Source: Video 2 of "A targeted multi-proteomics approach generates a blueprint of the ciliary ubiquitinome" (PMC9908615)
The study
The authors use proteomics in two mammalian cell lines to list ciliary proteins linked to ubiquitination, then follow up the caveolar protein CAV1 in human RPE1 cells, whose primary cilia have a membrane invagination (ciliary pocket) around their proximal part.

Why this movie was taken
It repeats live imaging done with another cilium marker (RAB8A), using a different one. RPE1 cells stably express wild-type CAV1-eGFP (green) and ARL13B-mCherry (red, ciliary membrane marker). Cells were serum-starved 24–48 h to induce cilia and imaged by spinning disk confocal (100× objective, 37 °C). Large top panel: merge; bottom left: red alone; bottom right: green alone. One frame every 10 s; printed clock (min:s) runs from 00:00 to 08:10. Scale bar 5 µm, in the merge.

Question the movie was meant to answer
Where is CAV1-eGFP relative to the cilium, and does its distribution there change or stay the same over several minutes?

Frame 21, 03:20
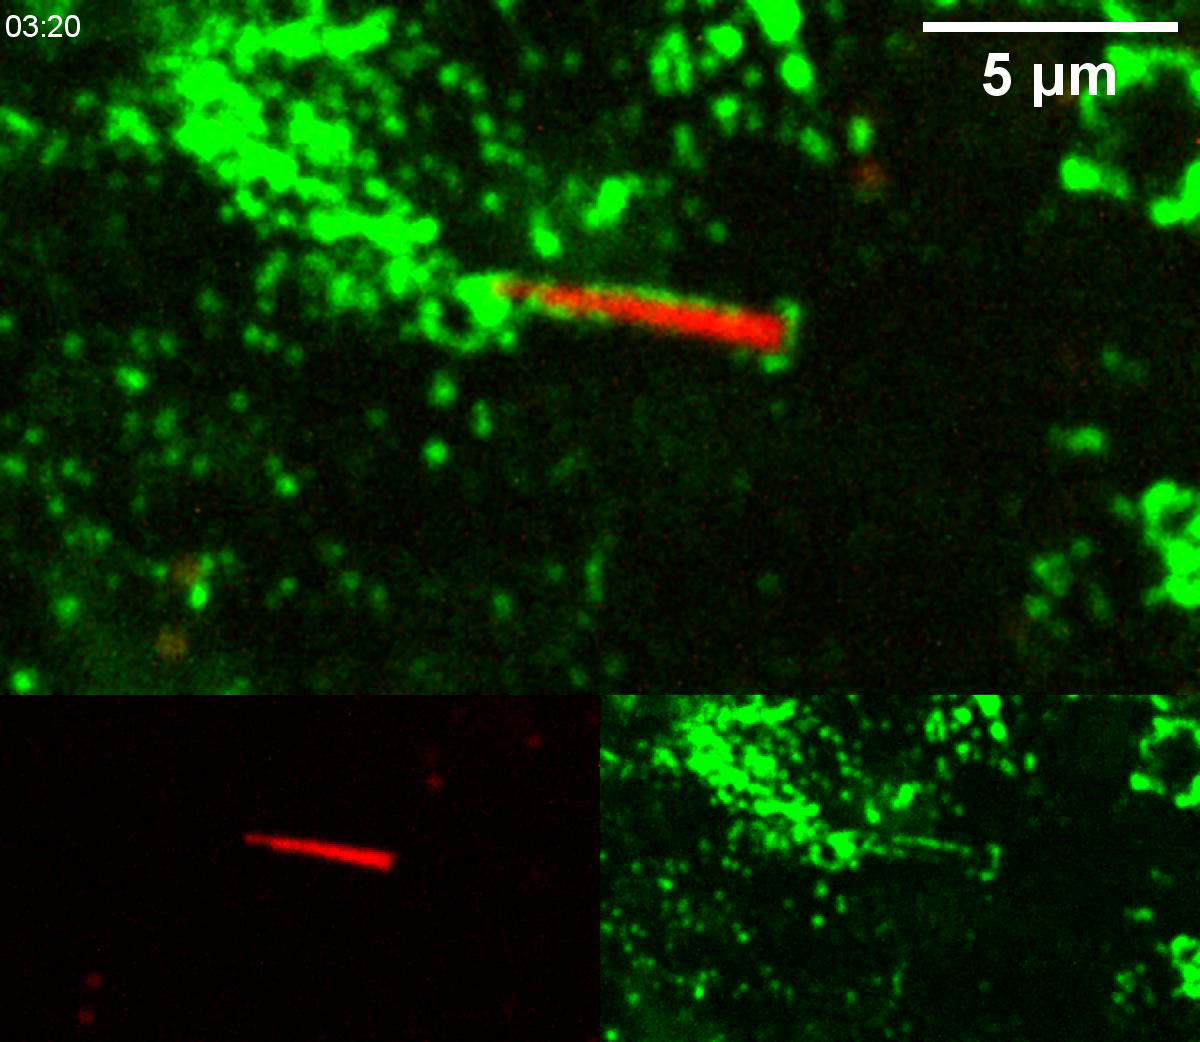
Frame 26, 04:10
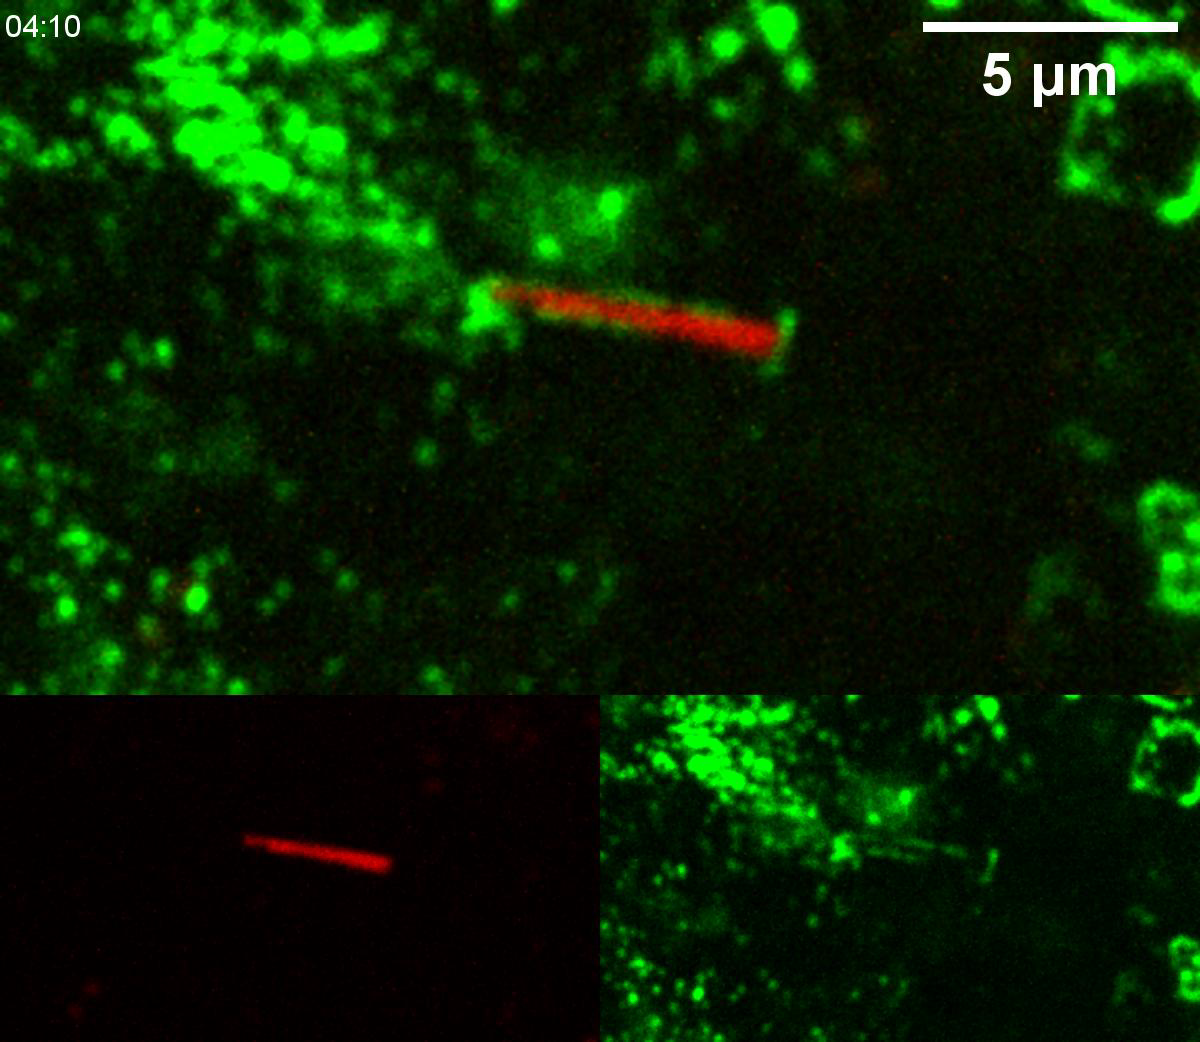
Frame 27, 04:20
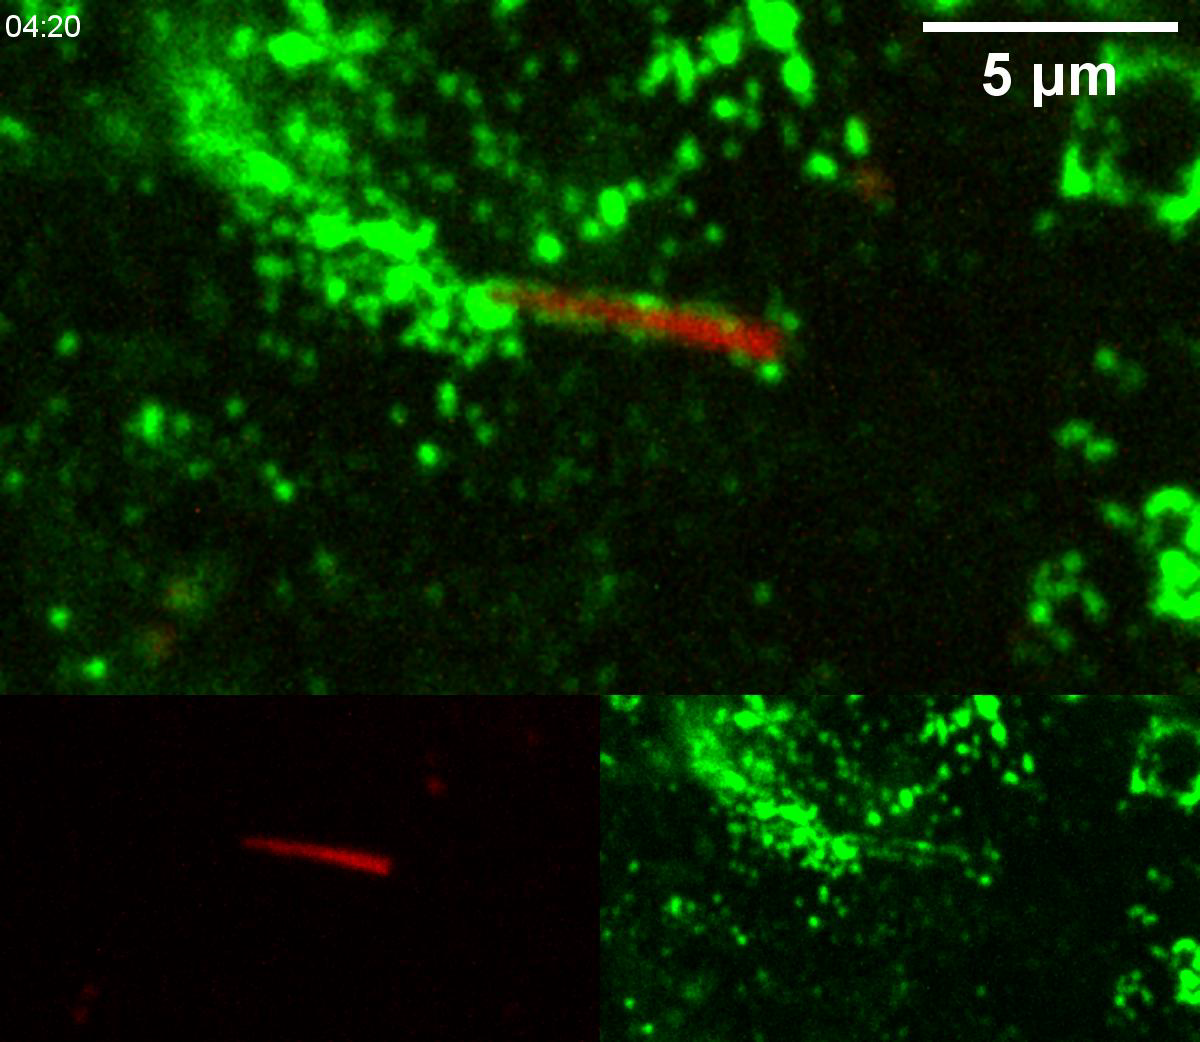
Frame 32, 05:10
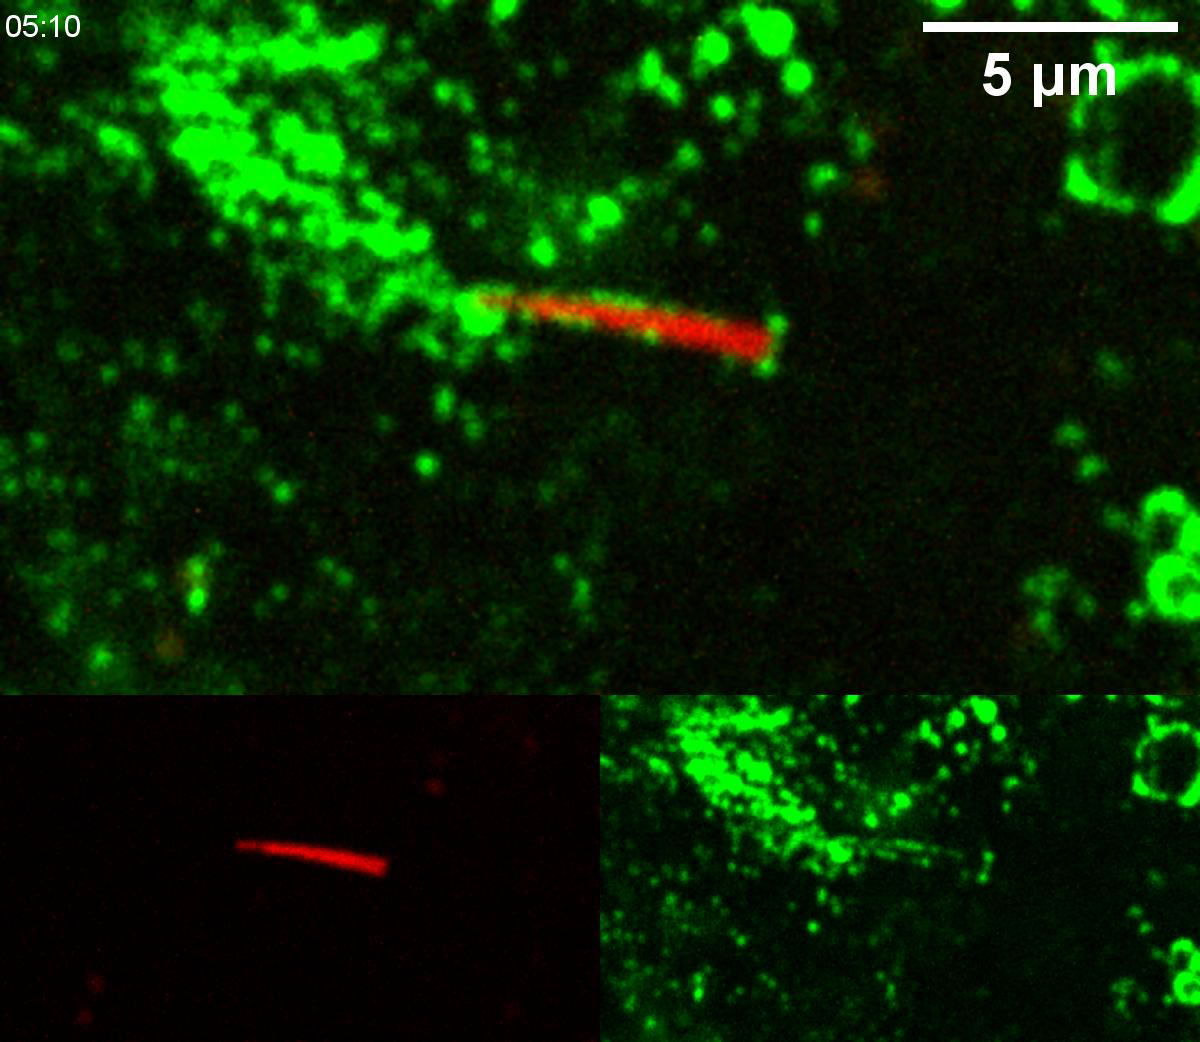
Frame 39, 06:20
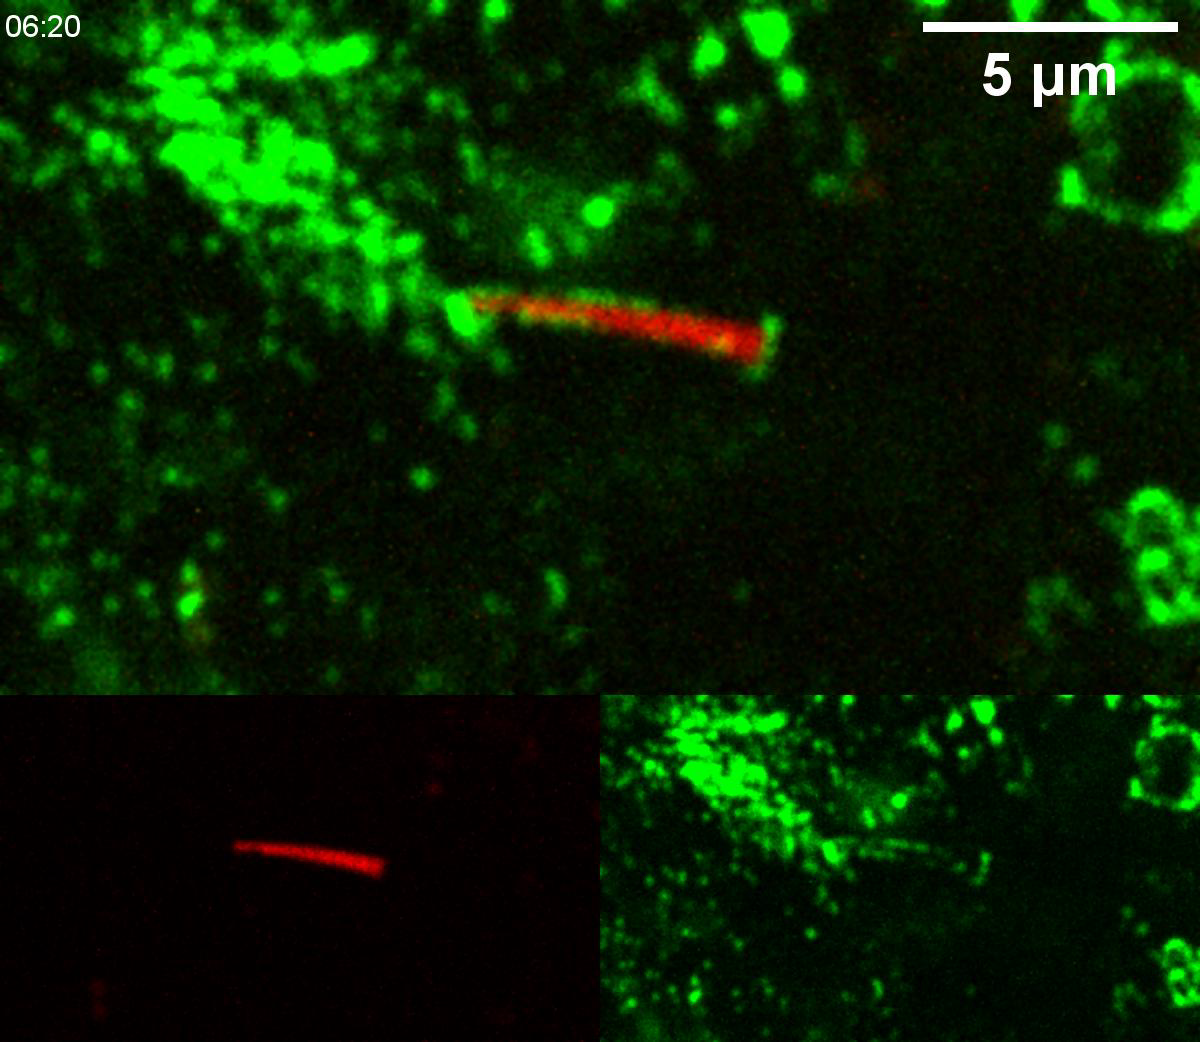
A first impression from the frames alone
CAV1 withdraws from about 1 µm of the cilium's side just as the shaft acquires a lasting bow. Seen: the line ends about 1 µm from the far end at 04:20 and about 2 µm from it by 05:00, and does not regrow. ARL13B and the far-end patches hold their brightness, and a slight bow appears at about the same time. The line seems to lie on the convex edge. Established: caveolae can flatten when membrane tension rises. Inference: bending may stretch the sheath on that edge and disassemble or displace caveolae, so the pocket could be mechanically responsive. Loss or sliding of sheath membrane could instead allow the bow, or the cilium may simply have rolled.

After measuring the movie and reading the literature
Caveolin fades from one side of cilium's pocket
In one living human cell, caveolin-1 faded over about three minutes from roughly 1 µm of one side of the membrane sleeve around the primary cilium; the cilium had begun to curve before that and went on curving afterwards, so the movie does not show that bending drove the protein off.

The primary cilium of RPE1 cells sits in a pocket of plasma membrane rich in caveolar proteins. Here CAV1-eGFP draws a line along each edge of the red shaft and a bracket across its right end. Everything below rests on one event, on one edge of one cilium; neither of the two other movies repeats it. The test that matters most, neighbouring focal planes, cannot be run.

The loss is seen. After straightening the shaft in every frame, the half-height edge of the upper line lies about 1 µm from the bracket until frame 28, then at 1.8 µm (frame 30) and 2.0 µm (frame 31), and mostly stays near 2.1 µm. The inner line and the bracket hold during the event, and dim-plane frames show the same fall. The signal does not move to the axis or lower edge while it is being lost, although both gain a little later. The line's total falls 22%.

It is a fading more than a sharp withdrawal. Against a fixed threshold the edge does not move until frame 34. Intensity fits are centred near frame 25 and broad, and about half of the loss from the peak is complete by frame 28. The outer signal had risen before it fell.

The link to bending does not hold. About half of the bow is present by frame 16; no step is detected across the loss, though a small one is not excluded; the clear later rise comes when the line has gone. The trends correlate overall (-0.65) but not frame to frame (-0.09) or after detrending. While the first half of the bow formed, CAV1 increased on the same convex edge (41 to 91 at 1.6-2.2 µm), opposite to the prediction.

Direction also matters. The paper labels a thick ciliary end capped by a CAV1 bracket as the transition zone (Fig. 9D; text), so the 'far end' is probably the base and the faded stretch proximal pocket. This is inference, without a basal-body marker.

In Video 1 the sheath ends also fluctuate without relation to curvature, though no change over four frames is as large. The source paper already calls CAV1 dynamic at the pocket and cites this movie, without a time course. EHD1 is known to enter and leave the RPE1 pocket within minutes (PMC6347608). What is left as new is a one-sided, local case for CAV1. The best reading is local turnover of CAV1-rich pocket membrane; its cause and exit route are untested. Z-stack kymographs of both edges with cavin1 and EHD1 in many cilia would decide.

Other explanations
(a) Bending stretches the sheath and flattens caveolae: about 7%. For: convex edge; raw correlation -0.65; best single bow step at f30; a small step not excluded; tension does flatten caveolae (PMC11509677). Against: frame-to-frame correlation -0.09, detrended +0.38 or +0.06; about half the bow was present by f16; CAV1 rose while that half formed. My estimate is about 1% edge strain, changing about 0.2% during the loss.
(b) CAV1 or sheath loss permits the bow: about 8%. For: the larger late bow follows the loss. Against: half the bow precedes it; one event.
(c) Rolling, or part of the sheath leaving the optical section: about 15%. For: late gains on the axis (26 to 39) and lower edge (20 to 28) by f44-46; single plane. Against: during the loss itself (to f30-33) upper edge falls 128 to 59 while axis and lower edge do not gain, and the summed cross-section falls 39 to 22.
(d) Drift, focus or bleaching alone: about 5%. Plane hops and red decline are real, but the loss is local and seen in matched dim frames.
(e) Sliding along the edge: about 4% as sole cause. Inner signal rises 99 to 116, so some may move, but the total is not conserved.

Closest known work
Nearest: PMC6347608 (opened): in RPE1, GFP-EHD1 moves in and out of the ciliary pocket membrane within minutes; its loss correlates with tubules. Same: minutes-scale loss of a pocket-membrane protein. Left as new here: CAV1, one edge, about 1 µm, with the bracket retained; one event only.
PMC9908615 (source, opened): dynamic CAV1 at the pocket, no time course.
PMC5290278 (opened): CAV1 at the RPE1 transition zone; no CAV1 time-lapse in the passages read.
PMC6362014 (opened): CAV1 loss lengthens cilia; no pocket dynamics in the passages read.
PMC11509677 (opened): caveolae flatten under tension in migrating RPE1 cells; not cilia.
PMC7105448 (opened): cilium fluctuations with basal-body motion; no CAV1.
PMC4972980 (not opened, abstract): most RPE cilia only partly emerged.

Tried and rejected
First straightening cropped the left part of the cilium; redone in a check. First Video 1 measurement clipped the base, a rewrite failed, a check replaced it; its RAB8A swelling makes curvature there noisy. Bow as a step at the loss: not supported, though a small step is not excluded. Focus, bleaching and pure sliding as sole causes: weakened. Roll: weakened for f28-33, not excluded later. Searches for CAV1 with cilium bending or pocket dynamics found no matching report.

